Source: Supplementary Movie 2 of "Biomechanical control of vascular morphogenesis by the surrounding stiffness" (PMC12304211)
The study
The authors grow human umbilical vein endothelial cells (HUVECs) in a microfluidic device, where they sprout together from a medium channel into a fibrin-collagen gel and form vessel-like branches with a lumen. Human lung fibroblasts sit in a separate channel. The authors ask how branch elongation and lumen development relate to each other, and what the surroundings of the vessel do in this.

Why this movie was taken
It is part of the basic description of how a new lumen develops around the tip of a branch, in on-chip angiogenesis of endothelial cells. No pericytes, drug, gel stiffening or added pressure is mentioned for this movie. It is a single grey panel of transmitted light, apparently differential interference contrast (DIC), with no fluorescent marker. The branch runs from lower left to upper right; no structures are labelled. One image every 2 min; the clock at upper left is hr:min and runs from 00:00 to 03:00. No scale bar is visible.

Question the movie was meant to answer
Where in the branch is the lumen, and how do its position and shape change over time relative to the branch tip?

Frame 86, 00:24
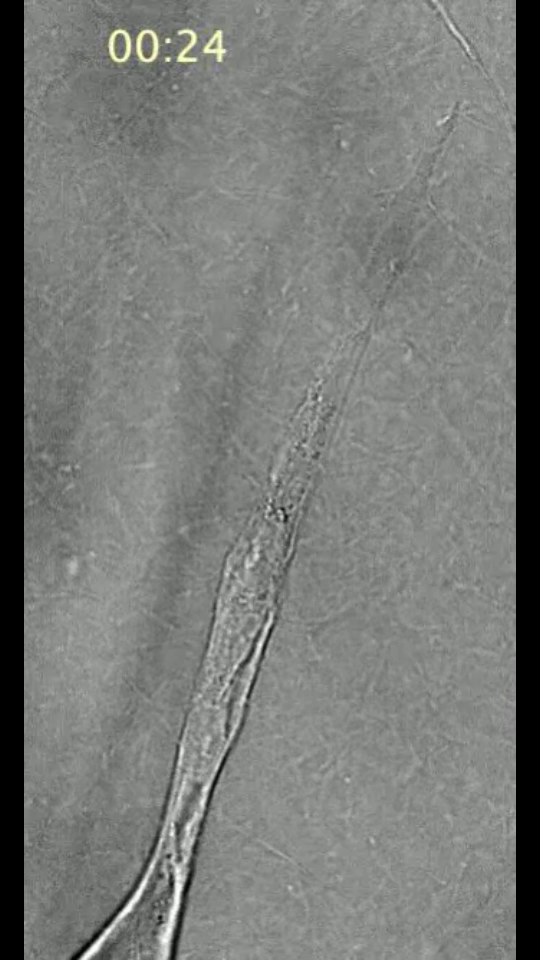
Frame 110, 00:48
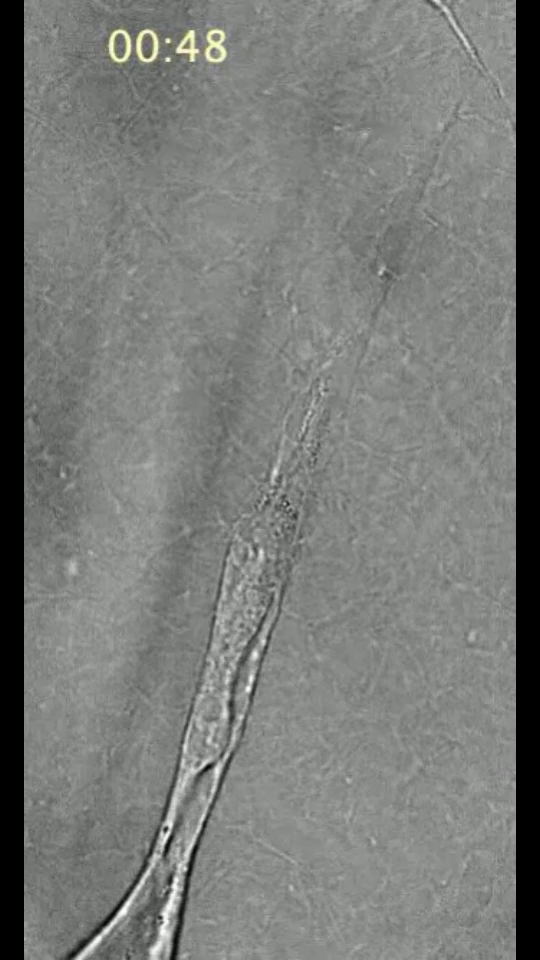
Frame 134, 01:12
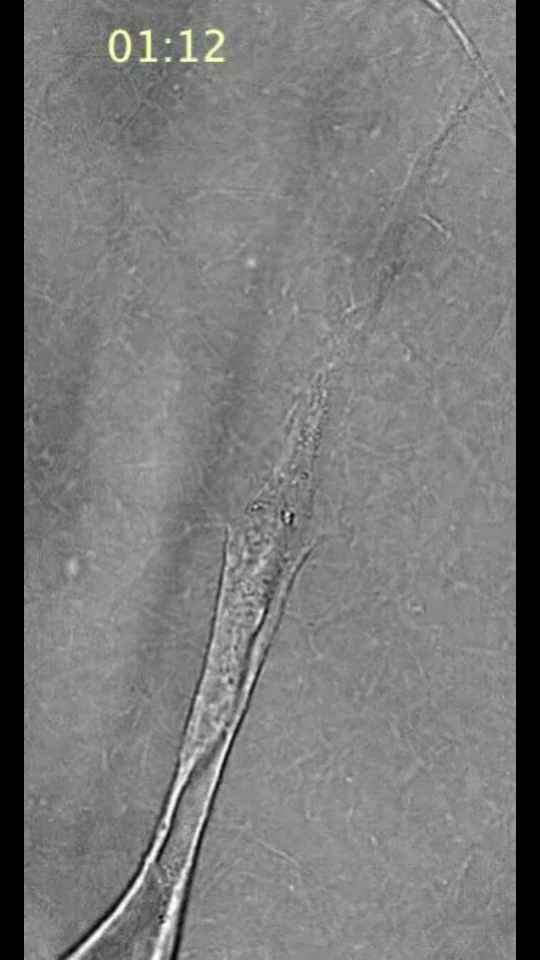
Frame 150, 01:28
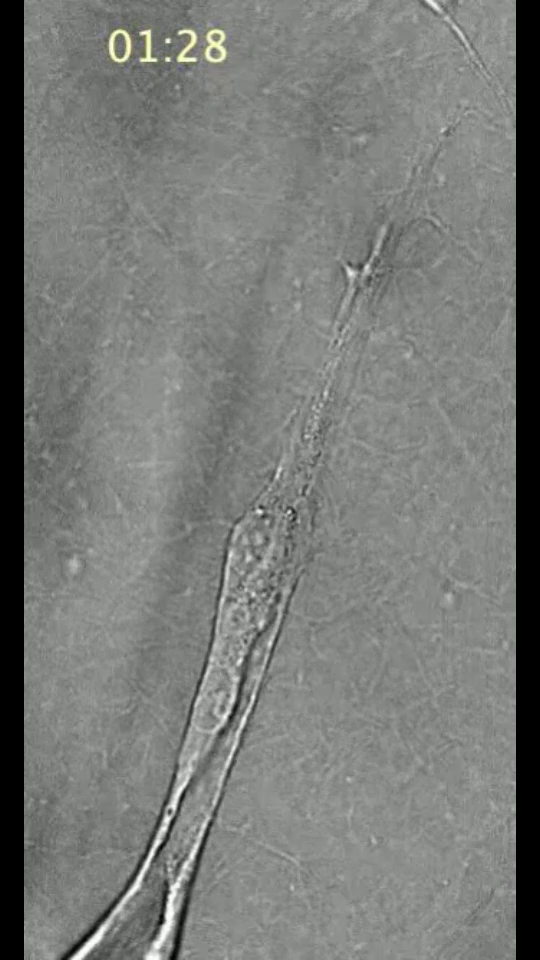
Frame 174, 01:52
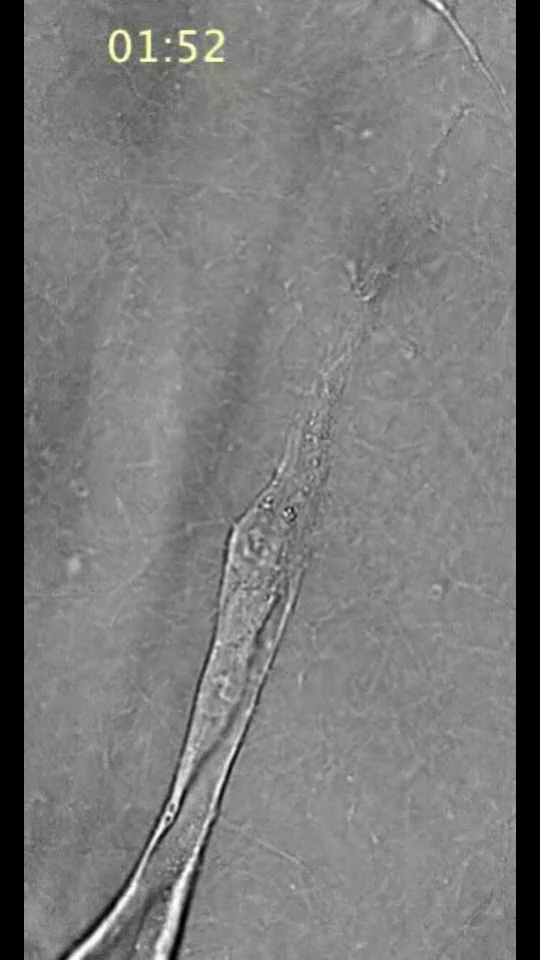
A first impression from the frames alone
Lumen opens as separate clefts ahead of the main cavity, on the same side wall each time. Frames: a cleft appears along one wall by 00:08, ahead of and apparently separate from the rear cavity, and joins it at about 00:52-01:00. From 02:40 a second cleft opens farther forward on the same wall, with a short contact still closing it off. Inference: the lumen may advance in jumps, by opening cell-cell interfaces ahead and then fusing them, rather than as one continuous front. The repeated side suggests a preferred junction line or a polarity difference. Established: separate lumens that later fuse are known in other vessels. The repeated one-sided order beside a paused tip is what deserves a look.

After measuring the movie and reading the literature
Vessel cavity appears to open ahead, then joins
In one movie of a growing vessel, a narrow gap beside one cell seems separate from the main hollow behind it for about half an hour before the two join, although this microscopy cannot prove that they were sealed off from each other.

First, what could not be tested: whether the gap was sealed, and whether it is true lumen between two cells. This needs dye, markers and z-stacks. All that follows is one branch in transmitted light.

A new vessel sprout must become hollow. The authors describe two ways: the existing cavity extends as a taper, or a separate cavity appears near the tip and joins it. This movie is their example of the first. The first reader saw something closer to the second, twice.

Of those two events, one completes. The recording has 91 time points and negligible drift. By about 0:08 a slit is plain ahead of the rear pocket, between a granular cell on the left and a thin layer on the right; a thinner slit may predate the movie. Between them lies a stretch of about 4-9 um with no clear detached line for roughly half an hour (corrected; proximal bridge). The line then detaches at 0:42-0:44 in the rear part and 0:50-0:52 in the front part. Soon one smooth cell edge bounds a single space.

Some measurements disagree. The front part of the bridge overlaps the weakest slit readings before joining, and a second ridge measure, which also picks up granules and wall halo, sometimes runs a line straight through.

The second event is weaker. A dark line appears at 2:38-2:40, ahead of a contact that persists to 3:00. It has no clear outer wall, never joins, and a fainter double line was there at 0:08-0:20. It may be a cell edge lifting. So "advances in jumps" is not shown. The repeated side needs no polarity difference: the same cell body lies on the left throughout.

The main rival is one lumen pinched too thin to see. The authors' 30-min outline agrees with this: it includes the forward slit and narrows to a point at the bridge. They saw the slit as lumen; no passage I read mentions a separate phase.

Of four other movies inspected, two show a distal cavity, both labelled fusion. The other extension movie, Movie 5, does not, at coarser sampling; nor does Movie 6.

The nearest known work opened is in zebrafish, where pockets between cells expand and coalesce. This is a new case of a known kind. What is left is narrow: one branch filed as continuous extension may contain one short open-then-join step.

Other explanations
1. One lumen pinched by the bulging left cell, with a thin or out-of-plane channel (about 35% for cleft 1). For: bulge at the bridge; the 30-min outline narrows to a point without a break; a check sometimes runs a line through. Against: break in corrected a check from 0:04 to 0:36 and texture-level contrast in the proximal bridge.
2. Cleft 1 is a fold, intracellular vacuole or cell-gel edge (about 5%). Against: it becomes continuous with the rear cavity and persists.
3. Cleft 2 is a cell edge lifting from gel or from a thin process, or a focal change (about 50-55% for that cleft). For: no clear outer wall, earlier transient double line, never joins. Against: sharp onset, lasts 20 min, authors' 180-min outline reaches that zone.
4. A polarity or side preference: not needed; one cell body defines one interface.
5. Drift, splice or frame repeats: excluded.

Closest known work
Nearest opened: PMC11564304 (passages). In zebrafish DLAV, luminal pockets form between adjacent cells, expand by cell rearrangement and coalesce, even without blood pressure. Same: separate pockets at cell contacts that join. Differs: in vivo anastomosis with junction and apical markers.
PMC12304211 (source; passages and figures opened): same assay, fusion class in Movie 3. Differs: this movie is filed as extension.
PMC11550478 (passages): luminal pockets later connect to neighbouring lumens. Same difference as the first.
PMC3899873, PMC4610218, PMC8380458: abstract openings only; vacuolation and repulsion model, cord hollowing, Rasip1.
Left as new: only that one branch published as an example of extension may contain one short open-then-join step.

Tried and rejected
A check: s axis reversed and wall lost distally; only the corrected proximal part is used. A check: threshold fires on granules and wall halo and disagrees with a check on the bridge; reported as against, not used as proof either way. A check: clean for the proximal bridge only, and does not date the start of the cleft. Two independent same-side events: rejected, one interface. Advance in repeated jumps: not shown, 1 completed event. Splice, drift and frame repeats: excluded. Searches 28, 29, 33, 34, 38 found no report of this exact case in a HUVEC sprout.

